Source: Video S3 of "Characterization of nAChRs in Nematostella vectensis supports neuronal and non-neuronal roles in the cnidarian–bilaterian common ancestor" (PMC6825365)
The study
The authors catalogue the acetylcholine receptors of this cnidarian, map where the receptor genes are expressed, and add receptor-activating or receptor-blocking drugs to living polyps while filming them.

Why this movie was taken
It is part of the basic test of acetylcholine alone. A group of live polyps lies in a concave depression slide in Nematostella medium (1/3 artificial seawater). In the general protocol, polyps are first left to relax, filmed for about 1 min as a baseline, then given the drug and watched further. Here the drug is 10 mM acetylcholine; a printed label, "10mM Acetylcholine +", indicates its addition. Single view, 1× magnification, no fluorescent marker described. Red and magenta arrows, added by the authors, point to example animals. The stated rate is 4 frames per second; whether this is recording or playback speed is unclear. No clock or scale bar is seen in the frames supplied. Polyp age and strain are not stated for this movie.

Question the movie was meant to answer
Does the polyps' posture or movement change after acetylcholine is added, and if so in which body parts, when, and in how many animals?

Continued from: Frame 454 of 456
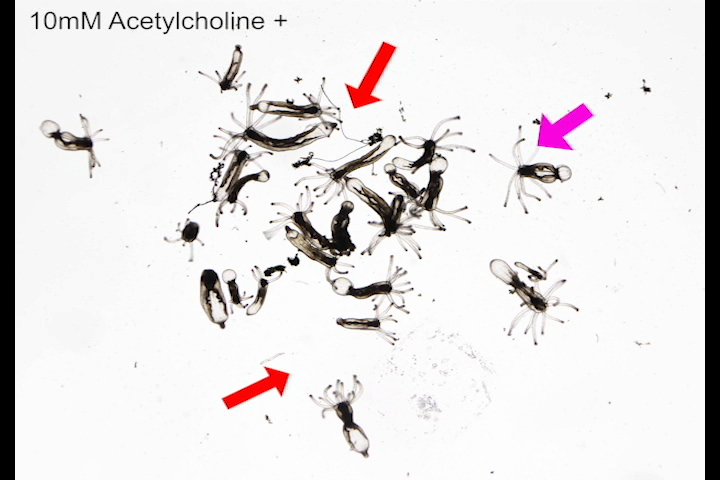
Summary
Each polyp is a fluid-filled tube. Circular muscle probably squeezes gut fluid along the column, while longitudinal muscle shortens or bends the tentacles and body. The file holds only 61 different images, each repeated for seven or eight frames, so frame numbers do not give biological seconds. Four per second fits playback; the recording interval is unknown. Published *Nematostella* make about 4–5 waves in 5 min [PMC8128482]; at that pace the 12–17 images per wave here would be some 4–6 s apart, which roughly fits the planned 1 min baseline.

Before addition (frames 1–129), most tentacles were long. Columns ran footward waves that emptied and refilled the physa, unsynchronised between animals. The acetylcholine label appears at frame 136, and flow probably carried off one polyp by frame 144. From frame 151 crowns shortened into dark stubs, some later than others, probably as tentacle longitudinal muscle contracted; the area of thin tentacle in the field was lowest near frame 174, at about 40% of baseline (slightly overstated by the lost animal). Relaxation was under way by frame 211, and most crowns that could be judged were long again by about frames 324–354. The lower red-marked polyp's tentacles, arched from the start, regained their earlier reach by about frames 294–324. Peristalsis continued throughout. The isolated polyp's column shortened by about a quarter just after addition, then lengthened again by about frame 196.

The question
Largely answered for the tentacles. They shortened in many, probably most, of the animals that could be judged, including both red-marked polyps and the magenta-marked one, whose crown reach fell to about half. Compare frame 121 with 159–188; frames 211–354 show recovery. Column waves did not visibly change in kind or pace: the lower red-marked polyp took 12–13 images per cycle before and after addition. The magenta-marked and isolated polyps kept cycling too, though with few cycles a modest change could be missed. In the study's medium-only movie one polyp contracted but tentacle area in the group did not fall, so flow or touch may explain an occasional animal, such as the isolated one, but not the group response. Overlap and defocus prevent an exact count. Receptor type and site of action need the other movies: with mecamylamine, a nicotinic blocker, the two red-marked polyps kept long tentacles after acetylcholine, which fits nicotinic receptors, but many of those animals were short-tentacled beforehand. Muscle or nerve remains unresolved.

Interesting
1. The tentacles recovered without visible washout. Receptor desensitisation, acetylcholine breakdown, dilution or fatigue could explain this. In the study's nicotine movie, most contracted animals stayed contracted to the end. Cholinesterase does not break down nicotine, so this fits acetylcholine breakdown, but nicotine also contracted some columns, so the two are not equivalent. I am fairly sure of the recovery, not of its cause. A second dose or a cholinesterase inhibitor would help separate these.

2. Peristalsis persisted through the tentacle response at an unchanged pace in the best-measured animal. Circular muscle, or its pacemaking, may lack the relevant receptors, be regulated differently or receive less drug through the body wall. Persistence is clear; the reason is a guess. Kymographs of more animals, injection of acetylcholine into the gut and calcium imaging in each muscle layer could test it.

3. The lower red-marked polyp moved foot-first by about 0.7 body lengths, starting slightly before addition and gaining roughly a tenth to a fifth of a length per wave (compare frames 91, 181, 279 and 369). The isolated polyp moved about half a length, also foot-first. Debris on the dish stayed still, so image drift is excluded. Peristalsis may drive crawling, related to burrowing; the mechanism is a guess. Track foot and crown against wave phase on different substrates, with and without a block of the waves.

